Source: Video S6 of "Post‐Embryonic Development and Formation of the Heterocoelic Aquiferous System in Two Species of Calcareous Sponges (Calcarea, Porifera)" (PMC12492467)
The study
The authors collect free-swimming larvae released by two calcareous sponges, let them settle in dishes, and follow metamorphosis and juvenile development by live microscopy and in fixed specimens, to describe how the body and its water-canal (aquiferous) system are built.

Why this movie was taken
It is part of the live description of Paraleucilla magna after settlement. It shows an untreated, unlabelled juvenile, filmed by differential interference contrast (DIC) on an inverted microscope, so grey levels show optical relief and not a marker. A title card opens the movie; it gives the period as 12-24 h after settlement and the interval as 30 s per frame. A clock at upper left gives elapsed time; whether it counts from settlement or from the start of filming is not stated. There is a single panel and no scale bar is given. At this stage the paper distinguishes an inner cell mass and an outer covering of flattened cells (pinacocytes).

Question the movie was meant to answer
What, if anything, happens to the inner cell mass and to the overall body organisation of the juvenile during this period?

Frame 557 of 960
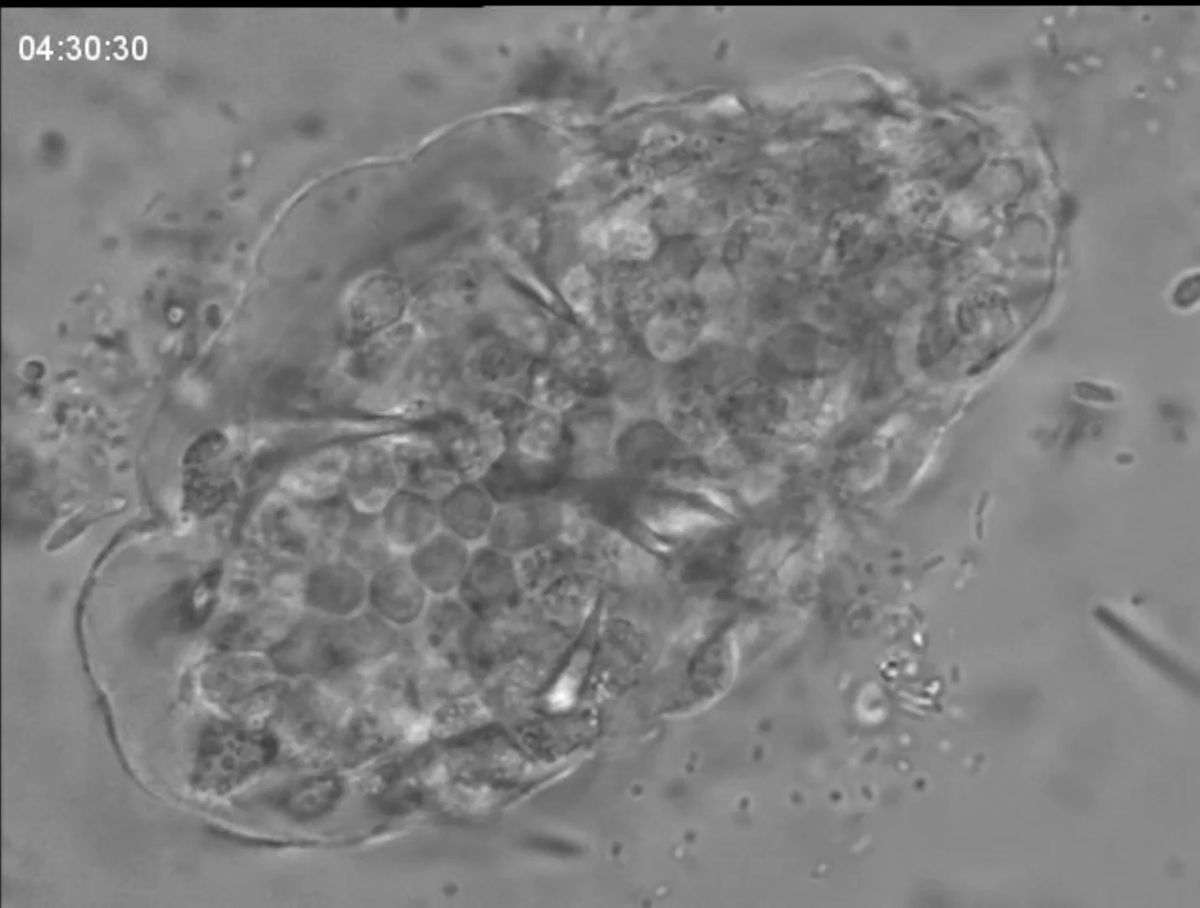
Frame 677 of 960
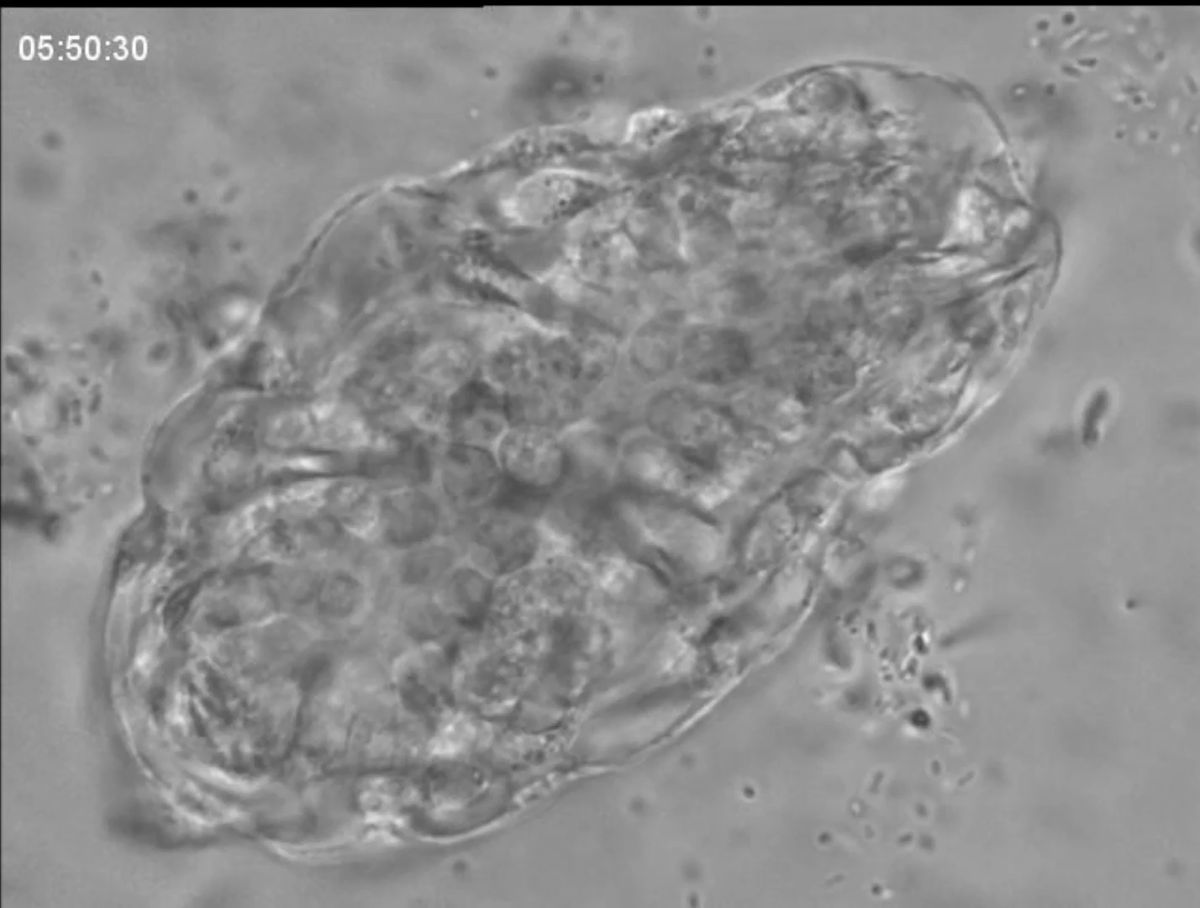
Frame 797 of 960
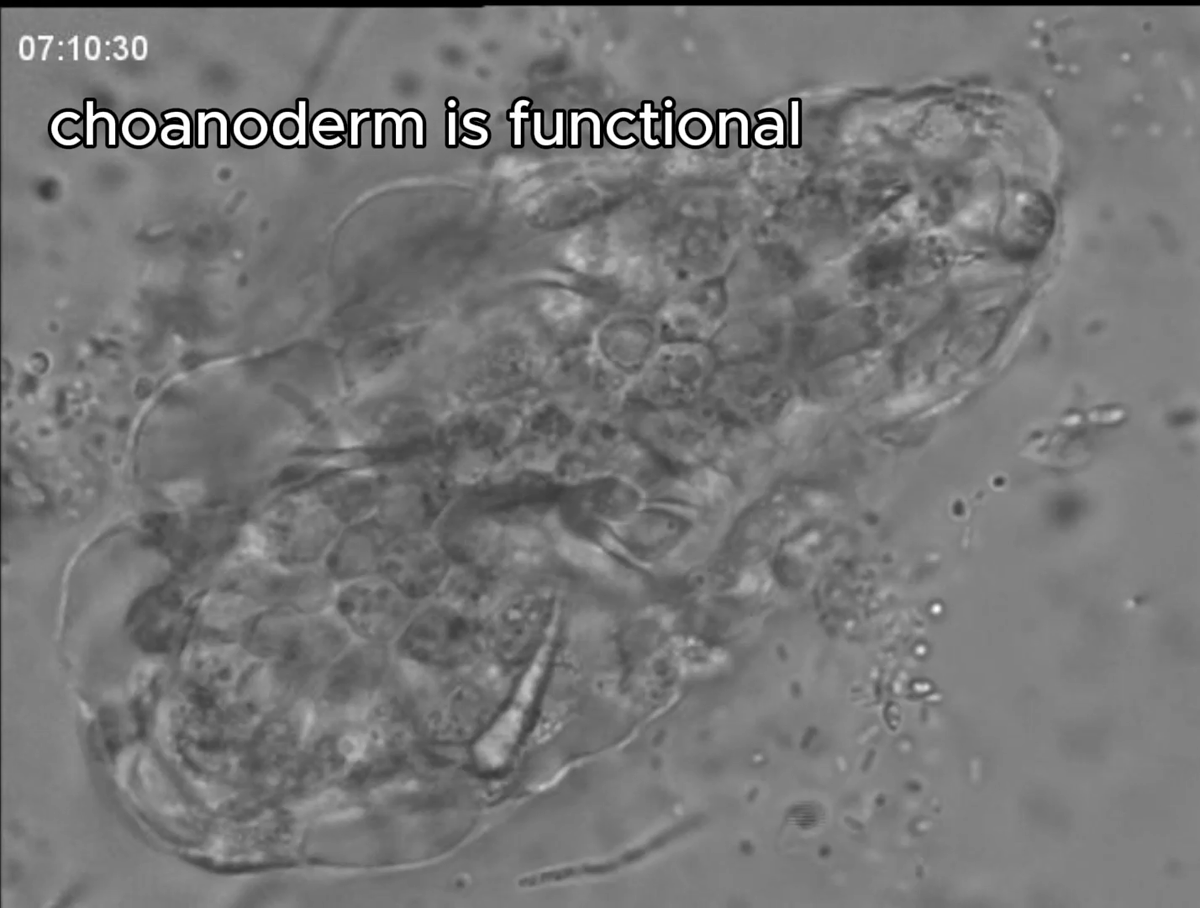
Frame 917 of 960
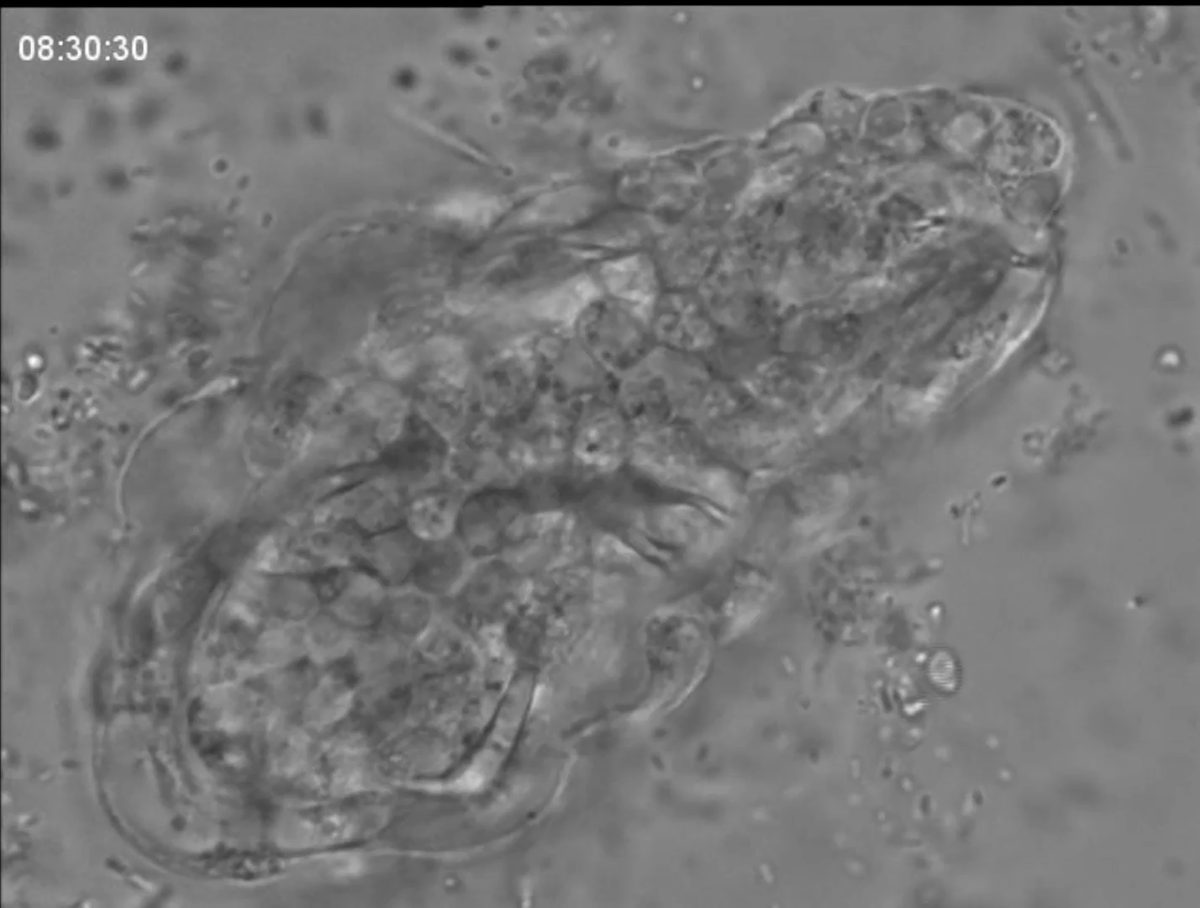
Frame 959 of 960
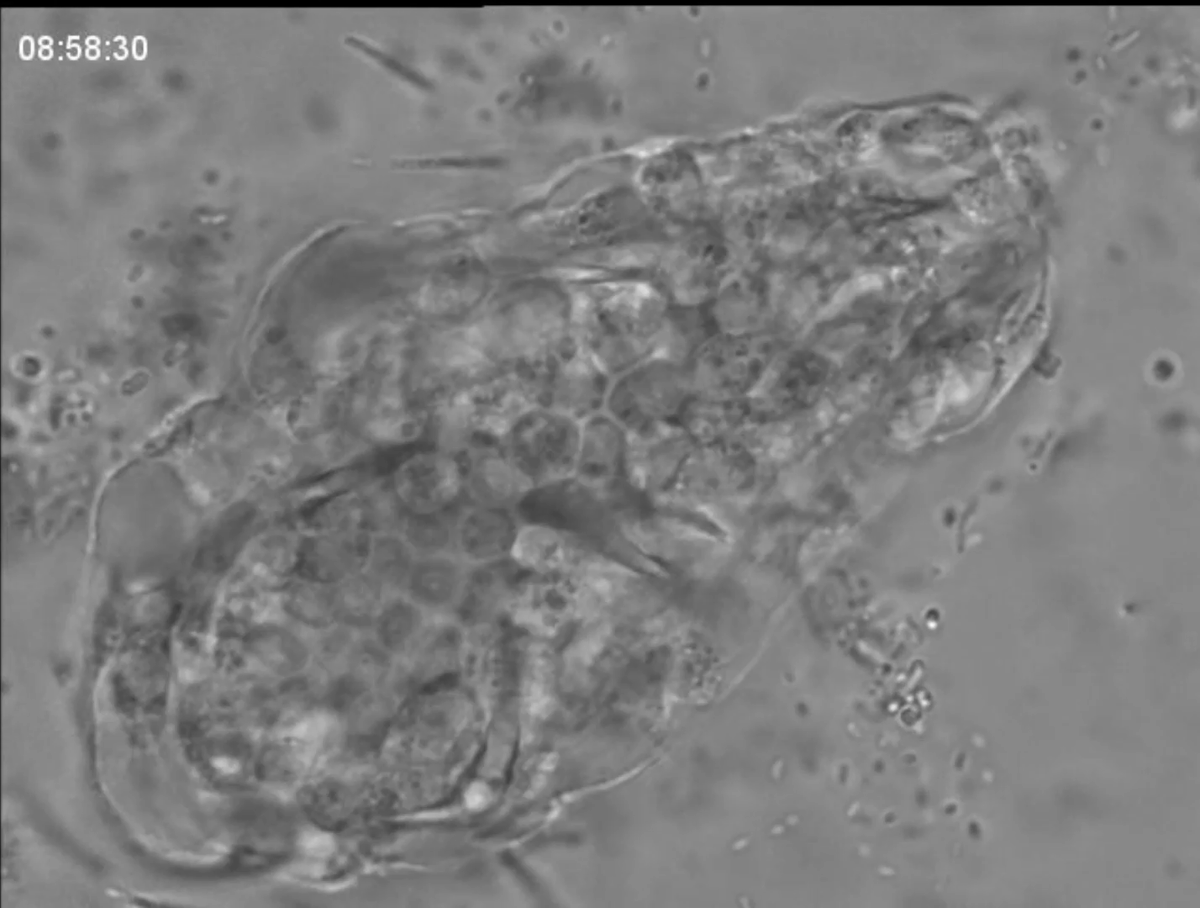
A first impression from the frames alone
The rays of the presumed triactine appear one after another: a broad ray first, a thin second arm hours later. Seen: a short, broad tapered ray is present from 4:30, about two cell widths long, and reaches a little over three by 7:45. A thinner second arm is evident at the base only from about 6:57 and makes an L by 8:04-8:30. No third ray is resolved. Established: calcareous triactines are usually described as starting from a common centre, with a sclerocyte pair serving each ray. Inference: growth is unequal or staggered between rays, or a diactine-like rod gains a side ray. Alternatively, the other rays were present but pointed out of plane and tilted into view. The authors label the secretion, but the background says nothing about ray order.

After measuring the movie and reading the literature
A three-rayed spicule seen edge-on and tilting
The spicule that seems to grow one ray and then, hours later, a second is most likely an ordinary three-rayed sponge spicule seen from the side: its thin arm is visible, off and on, about an hour and a half earlier than reported, and the one spicule in a sister movie has three points from the start of filming, though no depth images exist to prove it.

Calcareous sponges build a three-rayed spicule (triactine) with a small group of sclerocytes, a pair for each ray, starting together. The first reader proposed that in this Paraleucilla magna juvenile the rays appear in turn: a broad ray at 4:30 and a thin arm only from about 6:57. The test that would settle it, a z-stack, does not exist for this movie, so what follows concerns one spicule here and one in Video S7.

The broad ray is real and its image lengthens, from 123 px at 4:30 to about 185-192 px in most in-focus late frames. The late L is real too, seen in 27 of 27 sampled frames from 801 on. The timing of the arm is wrong. A thin process leaves the same corner of the base at 5:28-5:29 (frames 643-645), then around 5:37, 5:47 and 6:06-6:26. By 6:06 it is 78 px long, against 93 px near the end. It is then lost in 13 of 14 decoded frames between 741 and 767, and returns. Mineral that comes and goes is most simply mineral passing through the focal plane, though focus and turning were not separated.

One count goes the other way. In the 14 unobstructed frames between 557 and 599 no clear arm is seen, only short corner flares, and the arm does lengthen, 57 to 78 px, over the next stretch. A short delay before 5:28 therefore stays possible (about 17%). The start itself is lost, because the focal plane jumps between 555 and 557.

Video S7 supplies the control. Its triactine has three corners in the earliest frames examined. One ray is about twice the length of the others at frame 202 (127 against 55-65 px) and reaches 222 px at 562. Turning during transport, that same spicule comes to look like a single tapered blade with a bright base and no arms (frames 1054-1162), the look of the S6 spicule at 4:30. Known arms can vanish from such a view.

The paper describes this process: three sclerocytes secrete a triangle, three actines grow, and the juvenile triactines are tripods (Fig. 4d-f).

What survives is milder. In 2 of 2 spicules one ray looks longer, but in projection only and by hand-picked, unblinded lengths. In Sycon ciliatum the rays grew at similar rates, 1.4 and 1.2 um/h. Hours-long sequential ray appearance is not supported; the apparent order is best read as a viewing effect.

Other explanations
1. Staggered start, arm budding between 4:30 and 5:28: about 17%. For: arm in none of 14 unobstructed frames at 557-599; 57 to 78 px from 5:29 to 6:06. Against: flared base corners at about 561 and 569-575; misses of 13 in 14 frames later for an arm known to exist; S7's three corners at the start. Even so the delay would be under an hour after 4:30, not the reported two and a half hours.
2. Pure tilt with no growth: about 5%. For: no 3D length was measured. Against: the broad ray rises about 1.5-fold and reads 185-192 px in most in-focus late frames; the authors label 'elongation' in S7.
3. A diactine-like rod gaining a side ray: about 3%. For: only two rays resolved. Against: it is a wedge with a wide base, while P. magna diactines are two-tipped with a median swelling (Fig. 4a); the authors label it a triactine.
Unequal elongation between rays is compatible with the main explanation and is not a rival.

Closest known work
Nearest: PMC12492467 (opened), same species and process: triangle first, then three actines. Left as new: only a possible inequality between rays, in projection, in 2 spicules.
PMC4265532 (opened, passages; Sycon ciliatum): calcein gave 1.4 um/h for paired and 1.2 um/h for the unpaired ray. Same: rays measured separately. Differs: species, isolated labelled spicules, small inequality.
PMC5390275 (opened, passages): precursors form triplets, then six sclerocytes, founder and thickener per actine; supports a common start; no ray order in the passages read.
PMC12419799 (opened, passages): same founder/thickener scheme.
PMC10130156 (opened, passages; P. magna primmorphs): unpaired actines of finished spicules only.
PMC3821024 (opened, passages): general growth rate only.
None of the six searches turned up rays starting one after another; the older primary accounts (e.g. Woodland) were not read.

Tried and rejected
Looked for onset before frame 557: absent, but the focal plane jumps at 555/557, so it cannot be timed. Looked for a third ray in S6: none convincing. Looked for the arm in every decoded frame from 557 to 599: none clear. Corrected an earlier statement that the arm was out of sight throughout 749-767: it is clear at 757. S4 and S5 gave no triactine series. Automatic ray tracing was not attempted, because focus and overlay change frame by frame.

